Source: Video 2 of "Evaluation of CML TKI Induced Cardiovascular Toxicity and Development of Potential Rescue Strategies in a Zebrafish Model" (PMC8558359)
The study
The authors expose zebrafish embryos to tyrosine kinase inhibitors (TKIs) developed against chronic myeloid leukemia, and examine body morphology, blood vessels and blood circulation to assess possible cardiovascular effects.

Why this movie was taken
It is one of a set of live recordings used to compare circulation between drugs. The label printed in the frames reads Imatinib (20 µM). Embryos, with the chorion removed, were kept in the drug from 2 to 4 days post fertilization and examined at 4 days; DMSO was the negative control in the study. The study used the Tg(kdrl:EGFP) line, with GFP in endothelial cells, but this single-panel movie looks like plain transmitted light with no fluorescent marker. Live videos were taken on a Zeiss Axio Zoom V16 stereo zoom microscope. The view appears to be part of the trunk from the side. Frame interval, real duration and scale are not given.

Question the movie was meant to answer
What is the state of blood circulation in the trunk of an embryo treated with imatinib?

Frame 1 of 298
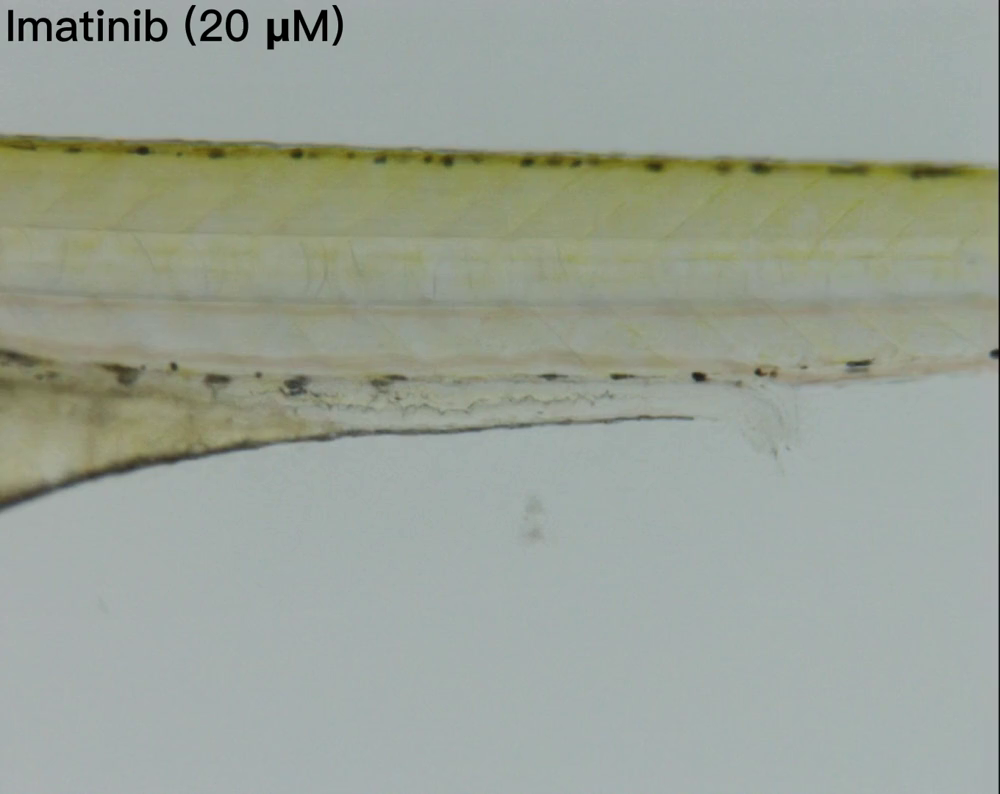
This is the trunk of a 4-day zebrafish embryo, a closed circulation seen through transparent tissue. The heart, outside this view, pumps red cells tailward through the dorsal aorta beneath the notochord. Segmental arteries then supply the myotomes and neural tube, and segmental veins drain into the posterior cardinal vein, which returns blood above the gut. Flow needs a beating heart, open vessels and an intact endothelial wall. Imatinib blocks BCR-ABL, but also KIT and PDGF receptors, the latter being important for vessel-supporting mural cells in other systems. The movie tests whether blood still moves after two days of exposure.

The trunk looks well built: it is straight, with chevron-shaped myotomes and a continuous notochord. The gut shows a folded lining and reaches the vent, and yolk remains toward the head. Melanophores line the dorsal and ventral stripes. A faint pinkish band beneath the notochord is probably the aorta, and a second, just above the gut, the cardinal vein; the tint suggests that haemoglobin-bearing cells fill both. No obvious blood pool or swelling marks a leak or oedema here, though the heart region is unseen. Filled vessels could hold moving or stagnant blood, so flow cannot be judged until later frames.

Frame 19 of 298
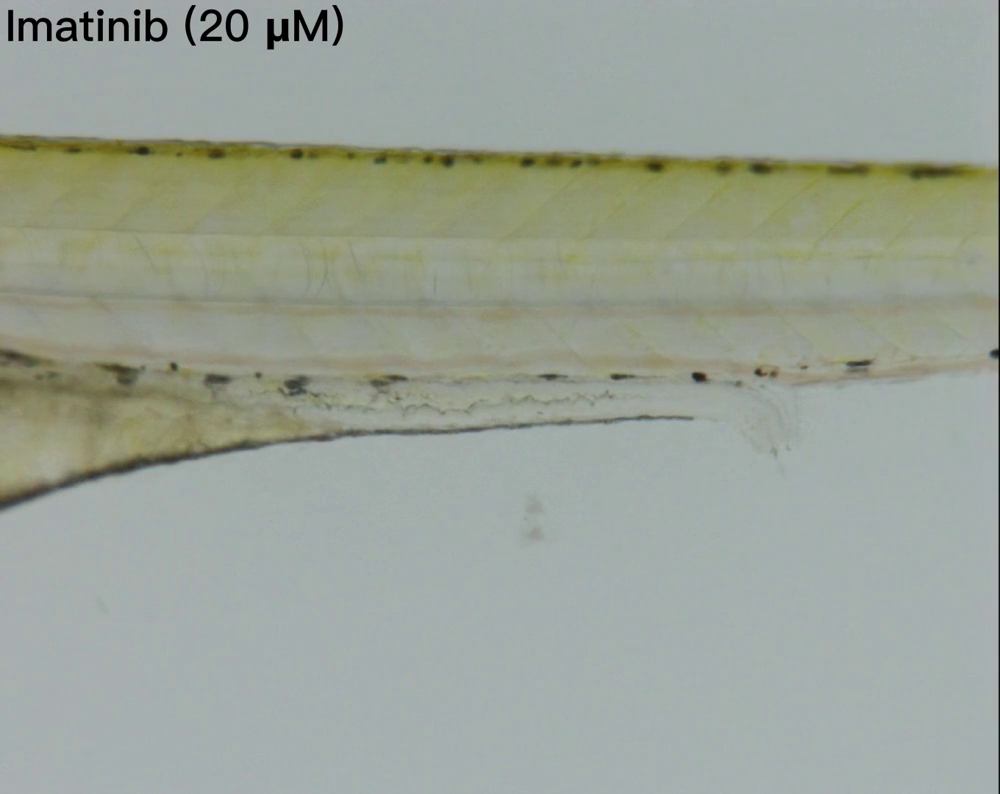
Venous blood is already moving toward the heart, though these first frames show it only faintly. Small dense and sparse patches of red cells in the vein above the gut shift headward, by roughly half a muscle segment, each time the recording supplies a new image (about every third frame). The aorta's patches are too faint here to give a direction. Single red cells are not resolved, so it is unevenness in their packing that makes the motion visible.

The two axial vessels keep the same course and width, and no stretch empties, swells or gains a fixed dark plug. In stalled zebrafish blood, packed cells and clear gaps stay where they are; here the pattern changes along the vessel while the pigment cells beside it do not move.

The myotomes do not twitch and the gut folds hold their shape, so body movement cannot account for the shift within the vein. The embryo is probably anaesthetised.

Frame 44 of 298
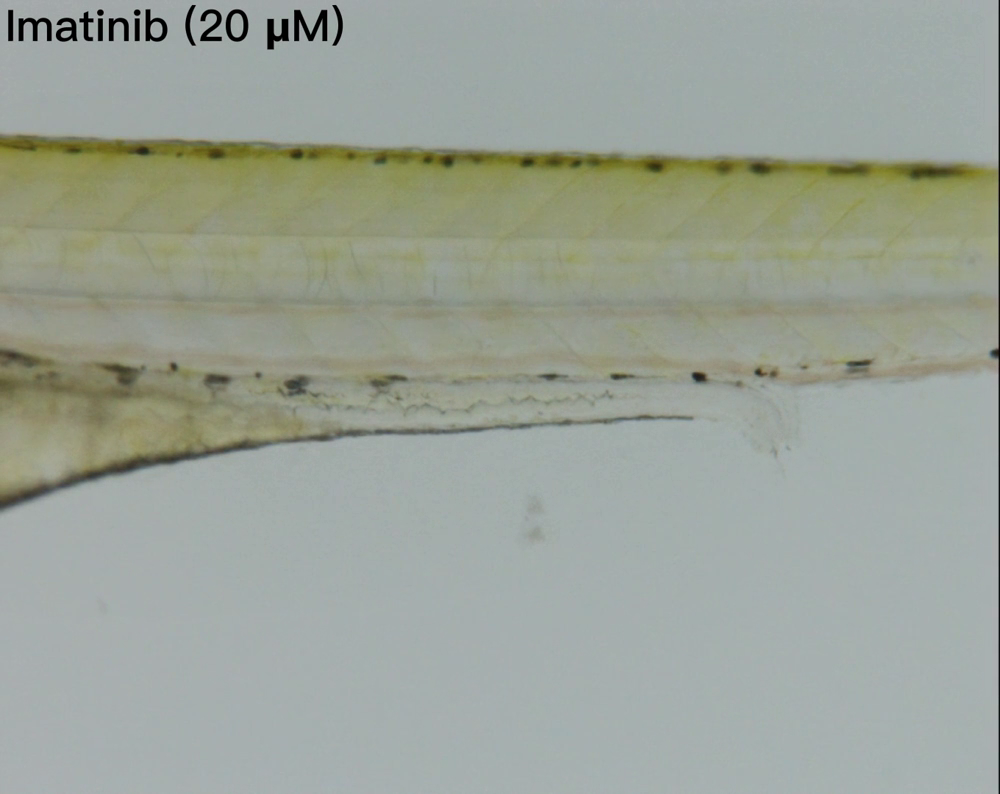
The trunk circulation is running: venous blood streams headward behind the vent and above the gut, and aortic blood moves tailward. In the vein behind the vent, dense and sparse groups of red cells advance by nearly half a muscle segment per new image, and by about three quarters of a segment above the gut. The faster headward stretch probably reflects a change of calibre and added inflow from tributaries.

The smaller vessels are perfused too. Behind the vent, a short file of red cells descends through a segmental vein from the level of the notochord toward the axial vein. This is the expected return route for blood that has passed the myotomes and neural tube. At the end of the interval a denser group of cells enters the axial vein from the tail. Nothing backs up at the vent, where blood from the tail turns into the trunk.

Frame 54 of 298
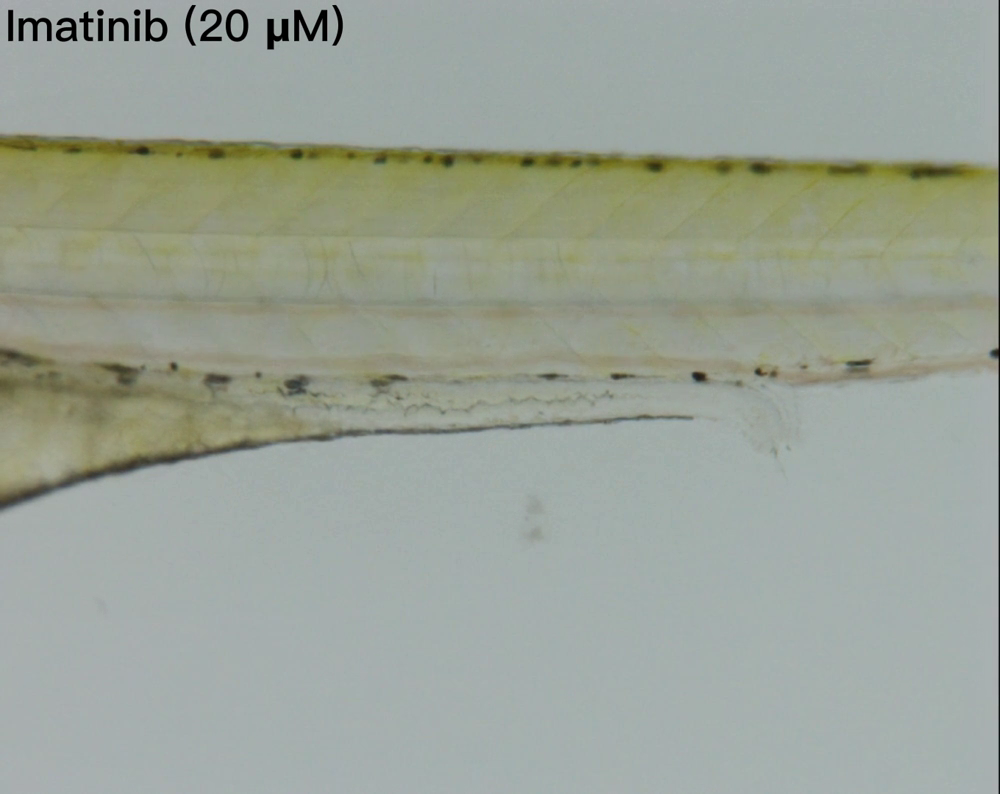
A dense group of red cells is returning from the tail through the vein behind the vent. It darkens that stretch by about a quarter compared with the previous interval, and advances headward by more than a segment while the pigment cells alongside stay put. Because it keeps moving and the vessel does not widen, this is uneven packing of cells in flowing blood, not new congestion or a clot.

The aorta carries its blood the opposite way, tailward, by roughly half a segment per new image. Opposite directions in two parallel vessels rule out drift of the embryo as the cause. A segmental vein behind the vent still carries a few red cells downward, much more slowly than the axial vein, as expected in a narrow vessel where cells pass nearly in single file. The beat itself cannot be read, because too few images fall within each heartbeat.

The gut folds and vent show no clear peristaltic wave, but this stretch is short.

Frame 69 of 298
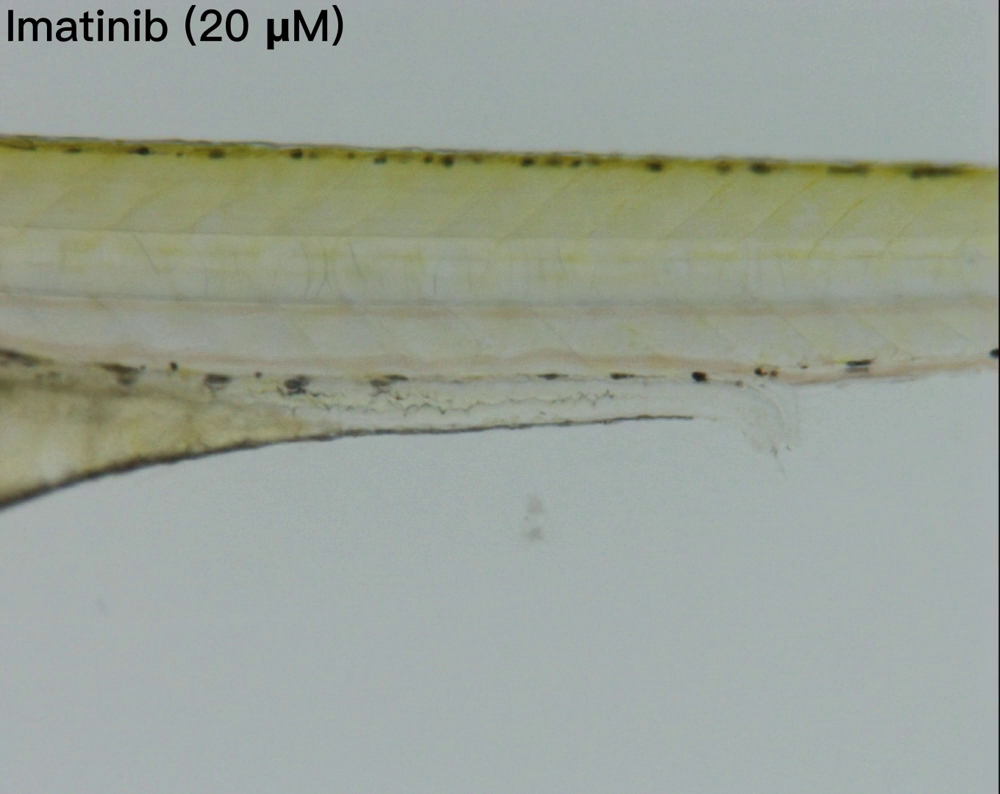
The dense group of red cells passes the vent and enters the vein above the gut, while blood behind it keeps following from the tail. Blood therefore moves through the bend at the vent without being held up. The aorta continues to carry its patches tailward at about half a segment per new image, so both limbs of the trunk circuit are working.

The melanophores offer a limited clue about the drug. In zebrafish, the imatinib-related receptor Kita is needed for melanophore migration before two days and for their survival afterwards [PMC1781495]. Treatment began at two days, so the drug could mainly have tested survival. Melanophores remain along the dorsal and ventral stripes in numbers similar to a DMSO embryo from the same study, and the flank midline is nearly bare in that control too. The sparse midline is therefore no sign of reduced Kita signalling, and the stripes give no evidence of pigment-cell loss.

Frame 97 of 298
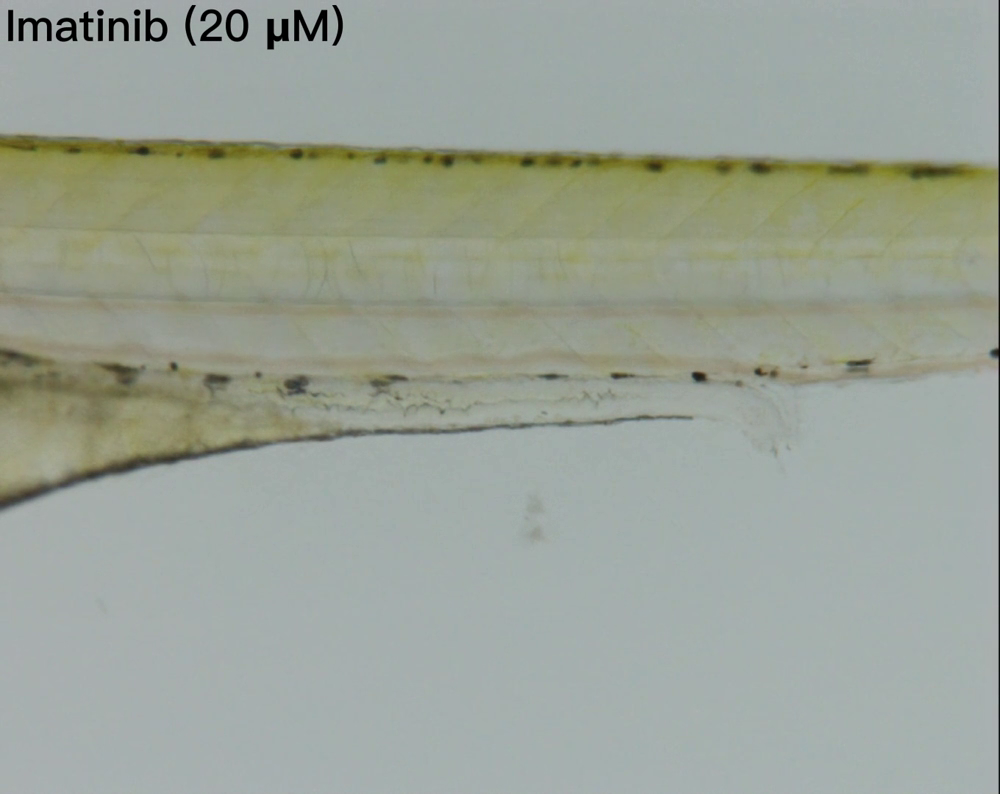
The circulation continues in both directions. In the aorta, a dense group of red cells travels tailward over about three muscle segments between roughly frames 78 and 93. In the vein, the earlier dense group spreads out above the gut, and a smaller one follows it from the tail and reaches the vent by the end. The blood behind the vent becomes less dense again, so the earlier darkening was a passing load of cells and left no residue.

The axial vessels keep their calibre and no blood lies outside them, so their endothelial walls hold while carrying flow. That says little about PDGF receptor inhibition. In zebrafish, mural cells are still completing their cover of the trunk arteries at four to five days [PMC8537713], and young vessels can stay intact with few of them. Mural-cell recruitment cannot be seen here.

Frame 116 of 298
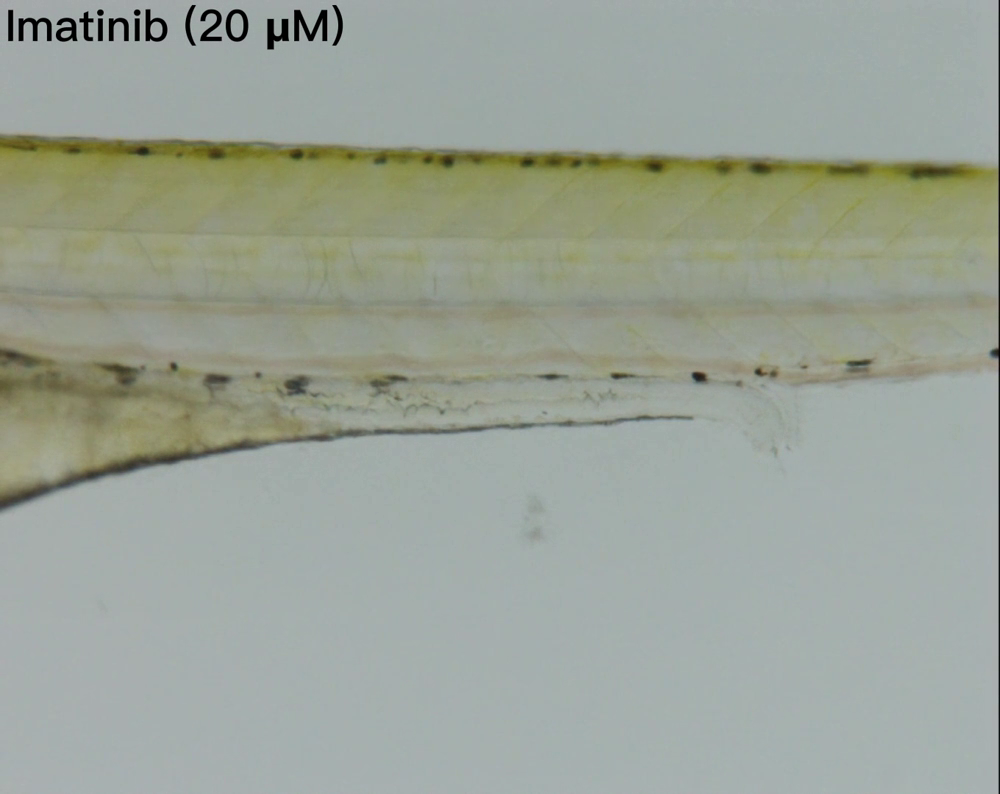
A compact group of red cells runs headward through the vein from the vent to about four segments nearer the heart, so returning blood covers a long stretch of trunk within this interval. In a segmental vein well behind the vent, another file of cells descends toward the axial vessels. Perfusion therefore includes the small vessels of the myotomes as well as the main loop.

The healthy look of the muscle fits this but would not have shown it. The myotomes stay clear and sharply bounded, yet zebrafish embryos can survive for several days without circulation [PMC7554775] because oxygen diffuses in through the skin. The moving cells are the better evidence.

The number of red cells returning also argues against severe anaemia. It says little about KIT inhibition, because zebrafish lacking Kita still make blood.

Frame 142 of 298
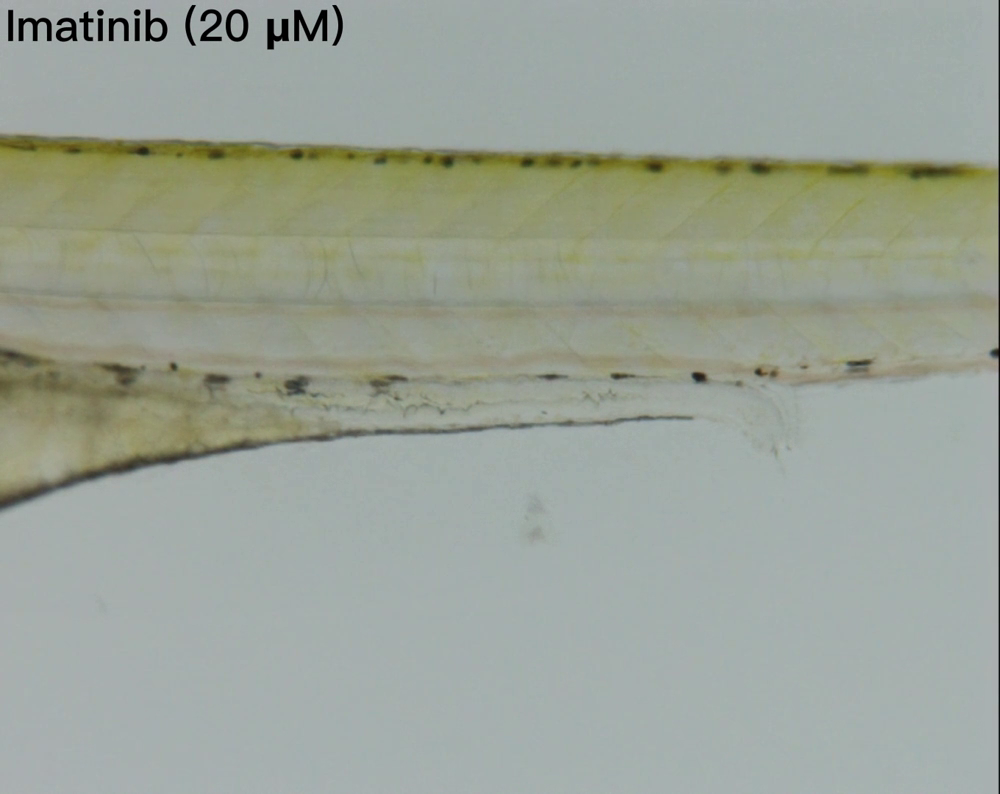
The vein now shows the opposite of a dense group: behind the last one, a stretch poor in red cells runs headward above the gut toward the yolk. Cell-rich and cell-poor stretches follow each other at the same pace, which marks continuous transport of blood. In the aorta, a dense patch moves tailward by more than a segment behind the vent.

The vein above the yolk, the visible stretch nearest the heart, accepts this stream without widening or darkening. In zebrafish with failing hearts, returning blood can back up in the veins and fluid often gathers around the heart and yolk. Here the yolk surface keeps its smooth taper with no fluid space opening beneath the skin. That gives no sign of venous congestion or yolk oedema in this region; the heart itself lies outside the view.

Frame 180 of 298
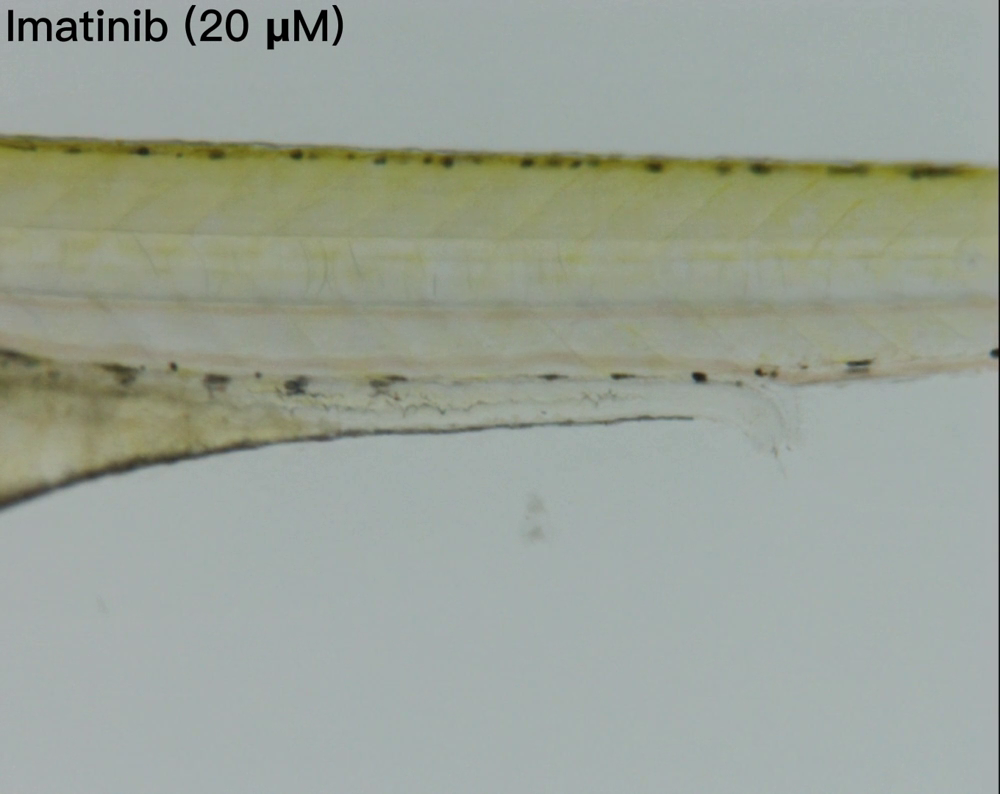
A distinct group of red cells travels headward from behind the vent to about two and a half segments beyond it, covering some five segments between roughly frames 140 and 164. It is dark enough to follow by eye as it rounds the vent, with a sparser stretch close behind it. Further cells then enter from the tail. A segmental vein behind the vent also delivers cells downward in the middle of the interval.

Transport at a steady pace through the bend at the vent argues against slowing or obstruction. Neither axial vessel changes calibre, so there is no sign of the recoil of the aorta or overfilling of the vein that would accompany an abrupt loss of cardiac output. Speed varies from image to image, as it would with a beating heart, but the images are too widely spaced to give a heart rate.

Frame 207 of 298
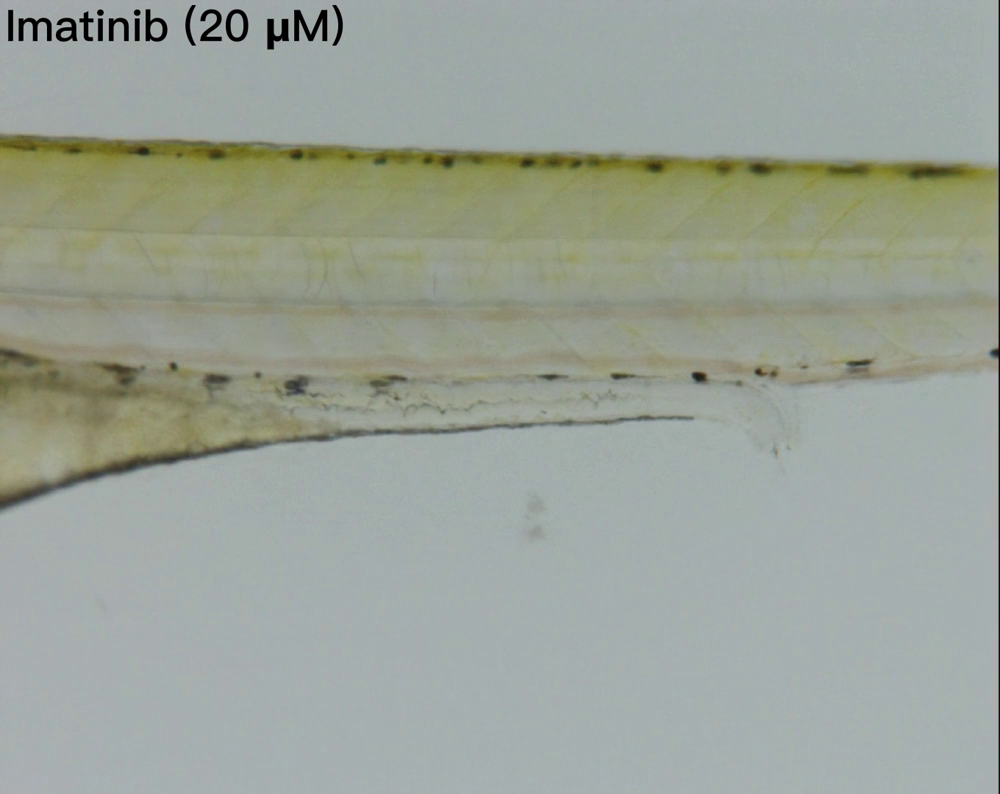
Blood keeps circulating: it runs tailward in the aorta, where a dense patch advances more than a segment behind the vent, and headward in the vein at the same pace as before. The slight overall differences in vessel tint mean little; the travelling patches carry the evidence. Late in the interval, files of red cells start down two segmental veins, one above the yolk and one behind the vent.

This says something about the heart, which is out of view. In a closed loop, blood keeps moving one way only while something maintains a pressure difference across it, and friction would stop the cells almost at once in vessels this small. The heart is therefore very probably beating and its valves working well enough to give forward flow after two days in imatinib. Stroke volume and rhythm cannot be judged from the trunk.

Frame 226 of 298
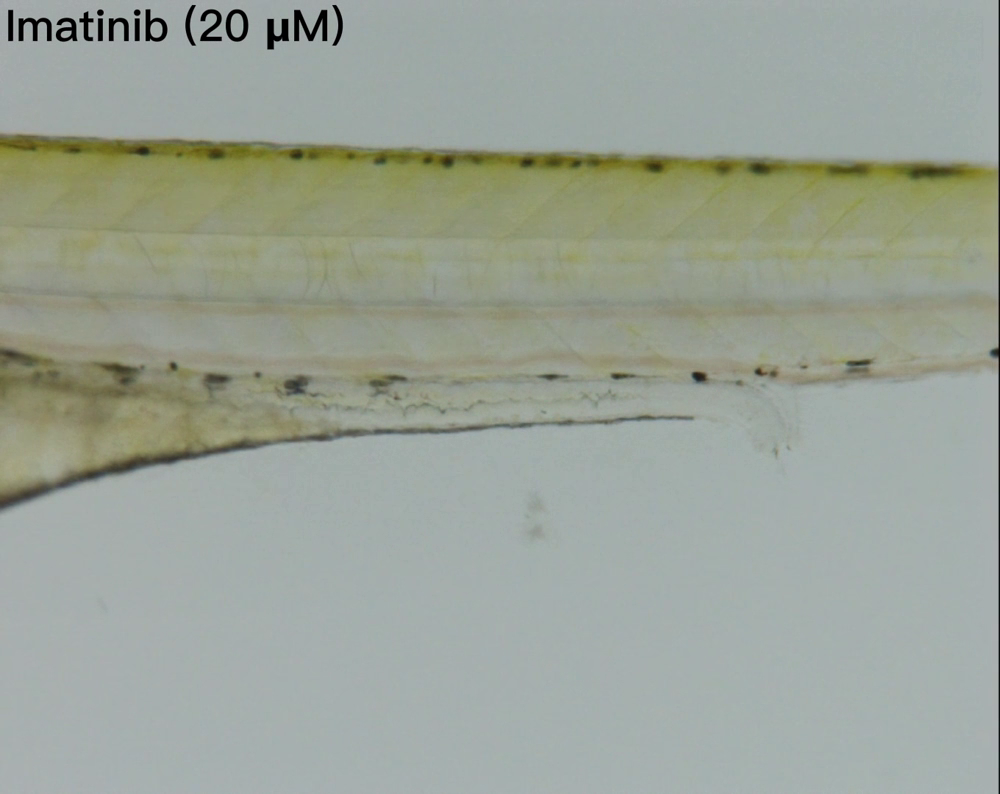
Segmental drainage is the clearest event here. A short file of red cells slides down a segmental vein behind the vent, from beside the notochord to the level of the aorta, and another drains above the yolk. Each moves only about a tenth of a segment per new image, several times slower than blood in the axial vein. Slow, nearly single-file passage leaves time for exchange with muscle and neural tube, while the wide axial vessels carry the bulk flow.

The axial vein continues headward at an unchanged pace, about half a segment per new image behind the vent and more above the gut. The changing pattern of dense and sparse patches is therefore real transport, not camera flicker. The gut and vent show no clear contraction wave.

